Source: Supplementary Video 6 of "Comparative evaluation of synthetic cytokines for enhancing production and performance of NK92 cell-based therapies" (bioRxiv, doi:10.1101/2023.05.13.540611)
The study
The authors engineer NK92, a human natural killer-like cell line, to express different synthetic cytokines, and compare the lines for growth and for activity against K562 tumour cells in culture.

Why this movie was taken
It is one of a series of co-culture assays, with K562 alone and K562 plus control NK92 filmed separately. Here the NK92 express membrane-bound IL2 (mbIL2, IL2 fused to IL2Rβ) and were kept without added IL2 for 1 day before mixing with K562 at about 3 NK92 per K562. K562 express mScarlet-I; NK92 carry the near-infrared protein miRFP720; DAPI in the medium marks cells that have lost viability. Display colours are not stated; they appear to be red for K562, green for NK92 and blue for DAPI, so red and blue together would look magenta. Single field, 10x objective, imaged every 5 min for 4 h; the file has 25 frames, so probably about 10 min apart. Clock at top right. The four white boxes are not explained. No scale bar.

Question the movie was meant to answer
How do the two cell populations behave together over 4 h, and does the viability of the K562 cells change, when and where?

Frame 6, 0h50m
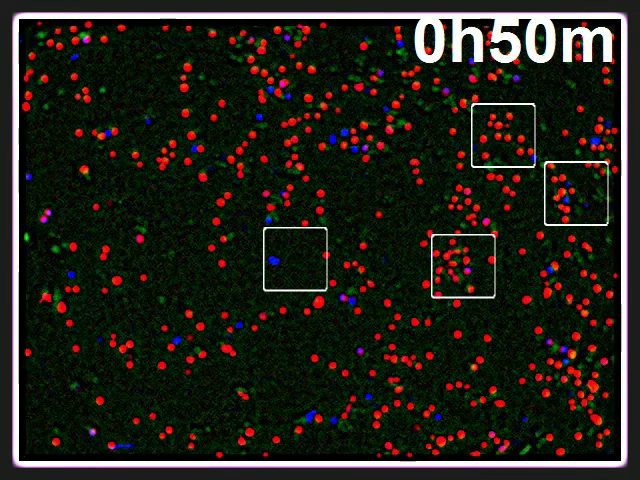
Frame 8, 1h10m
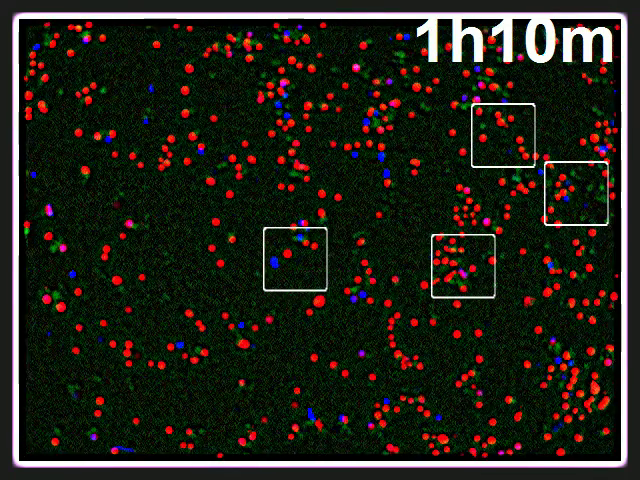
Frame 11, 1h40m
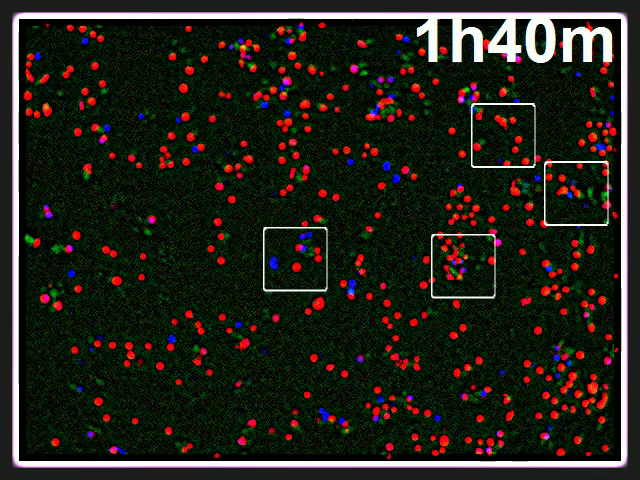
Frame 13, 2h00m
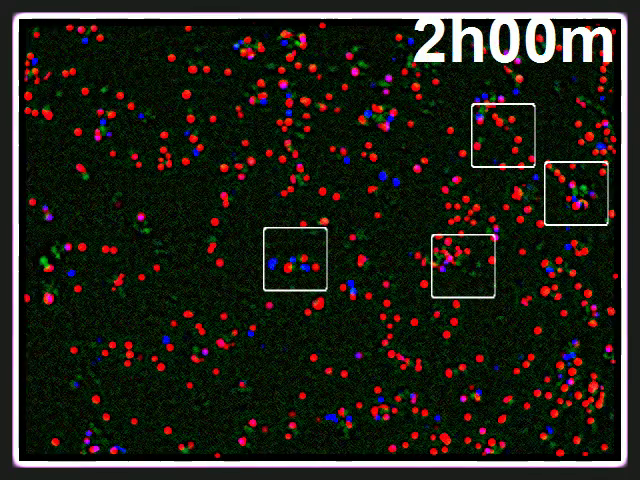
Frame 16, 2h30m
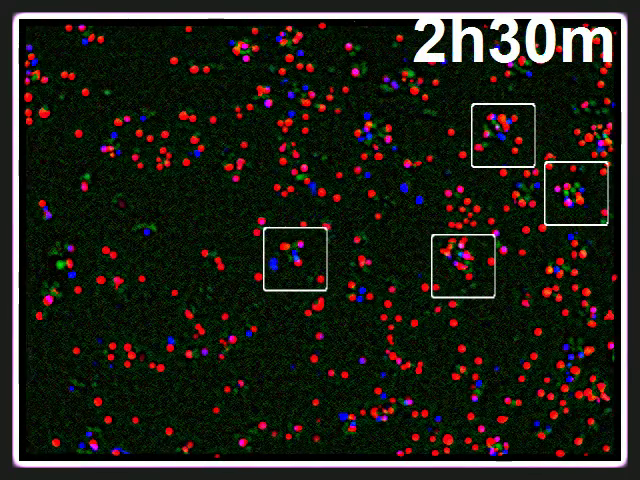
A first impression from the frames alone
K562 that hold mScarlet for hours after DAPI entry are mostly isolated; the fastest loser stays held by an NK92. Seen: besides the long-followed cell, a second K562 in the upper centre is DAPI and mScarlet double-positive by about 0h50m to 1h10m. What is probably the same, nearly stationary cell is still double-positive close to 4h00m, mostly with no NK92 pressed against it. The left-edge K562 kept in contact with a bright NK92 lost almost all its reporter within about half an hour. Known: DAPI is a small dye and mScarlet a protein, so the first lesion can admit one and hold back the other. Inference: a single hit may leave a small or partly repaired lesion, and continued or repeated NK92 contact may be needed to empty the cell. mScarlet retention would then read out attack dose, not just time since death.

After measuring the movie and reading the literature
Killer-cell contact does not clearly predict reporter loss
After the viability dye enters, some tumour cells keep their red protein for hours and others lose it in tens of minutes, but 11 of 17 long keepers in this movie had killer cells beside them for at least half of that time, so the idea that continued contact empties the cell is not supported.

When a killer cell damages a tumour cell, a small dye can enter before a protein leaks out. The first reader proposed that K562 keeping mScarlet for hours after DAPI entry are mostly isolated, that those emptied fastest are held by an NK92, and that retention therefore reads out attack dose.

The decisive tests, NK92 removal after the first hit and unclipped 5-min reporter traces, cannot be run on this file. What can be counted does not support the claim.

Two sightings are real. The upper-centre K562 is one traceable cell, double-positive from about 1h00 to the end. The left-edge K562 beside the bright NK92 goes from red to blue within 20-30 min of DAPI onset. The contrast drawn from them fails. The keeper has NK92 beside it in almost every frame. Next to the fast loser, another K562 held by NK92 needs about 100 min. Elsewhere a K562 with little contact empties steadily.

In the main movie, 11 of 17 cells keeping red for an hour or more were in contact for at least half of that time, and loss was 5/32 with early contact against 4/25 without. Red at 30-50 min did not follow contact (rho 0.147, p=0.52, n=21). Some numbers lean the other way: losses per frame were 3.9% with contact and 2.7% without. In Video 14, 9 of 11 keepers were in sustained contact, yet all 3 losses followed contact and a weak trend remains (p=0.067, n=9). A modest effect is not excluded.

An untested alternative is that lesions differ from the start. In Video 11 strong early DAPI went with later red loss (rho -0.548, p=0.004, n=26). The main movie showed the same split (3/6 against 14/15 still red) but no significant correlation (p=0.36), and Video 14 showed nothing. Both signals may report the same leak. Death mode was not measured.

Limits are serious. Red is clipped at 255, frames are 10 min apart, and NK92 green is faint. The contact measure scores 11% at random points, and crowded losses can be swaps. The K562-alone movie gave no qualifying onset, but a few magenta objects are visible in it, so that negative is weak. One cell empties, or is replaced, within 10 min with NK92 adjacent after some 90 min of retention, the best surviving case for a second hit.

The paper reports cytolysis and counts only. Summed sublethal hits are known for CTL.

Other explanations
(a) Attack dose by continued or repeated contact (first reader), about 15%. FOR: fast left-edge cell; one cell near (287,84) bright for about 90 min, then turned into or replaced by a purple cell about 9 px away in one 10-min step with NK92 next to it; Video 14's 3/3 losses after contact and rho -0.63, p=0.067; unfiltered main hazard higher with contact (12/174 vs 5/125). AGAINST: 11/17 and 9/11 keepers in sustained contact; main early contact 5/32 vs 4/25; Video 14 cell 56 keeps R about 250 for 160 min with contact in 94% of frames; Video 14 cell 212 keeps falling after close contact wanes; cross-section reversed in the main movie (52% vs 36%) and Video 14 (72% vs 28%). A modest effect is not excluded. 
(b) Display and tracking: clipped red hides partial loss; 10-min sampling and crowding swap cells. FOR: saturation, swaps on strips. AGAINST: slow isolated decays are clean. About 25% as the main source of any apparent contact pattern. 
(c) Time since death alone with equal leak: 20-30 min against 160 min retention speaks against. About 5%. 
(d) DAPI slowly entering intact cells: possible for faint pink keepers such as 284 and 299; Video 4 gave 0 qualifying onsets but does show a few magenta objects. About 10%.

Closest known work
PMC8410835 (opened, passages) is nearest: CTL deliver sublethal perforin hits that are repaired or summed, damage half-life about 57 min. Same: the dose-and-repair idea. Differs: CTL on melanoma and B-cell targets, outcome is apoptosis, no timing of cytosolic-protein loss after dye entry in the passages read. It also notes CTL staying on dead cells, which makes contact after death a poor dose measure. PMC6092488 (opened, passages): NK92-C1 on HeLa, single-cell protease reporters before death; no dye-then-protein loss in the passages read. PMC4820656, PMC5562680, PMC7386628: search results only. Left as new: only the unproved link between contact after dye entry and protein loss, which these data do not support.

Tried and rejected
Raw loss hazard without swap filter (main 5/125 without vs 12/174 with contact; Video 14 1/45 vs 2/133): not relied on because strips show identity changes in crowds. Video 11 contact correlation (rho 0.352, p=0.078) not interpretable because no cell scored contact. DAPI level as general predictor: held in 1 of 3 movies. Half-life regression, log-rank and per-cell hand adjudication of all 57 tracks were not done; red is clipped and the call budget was spent.

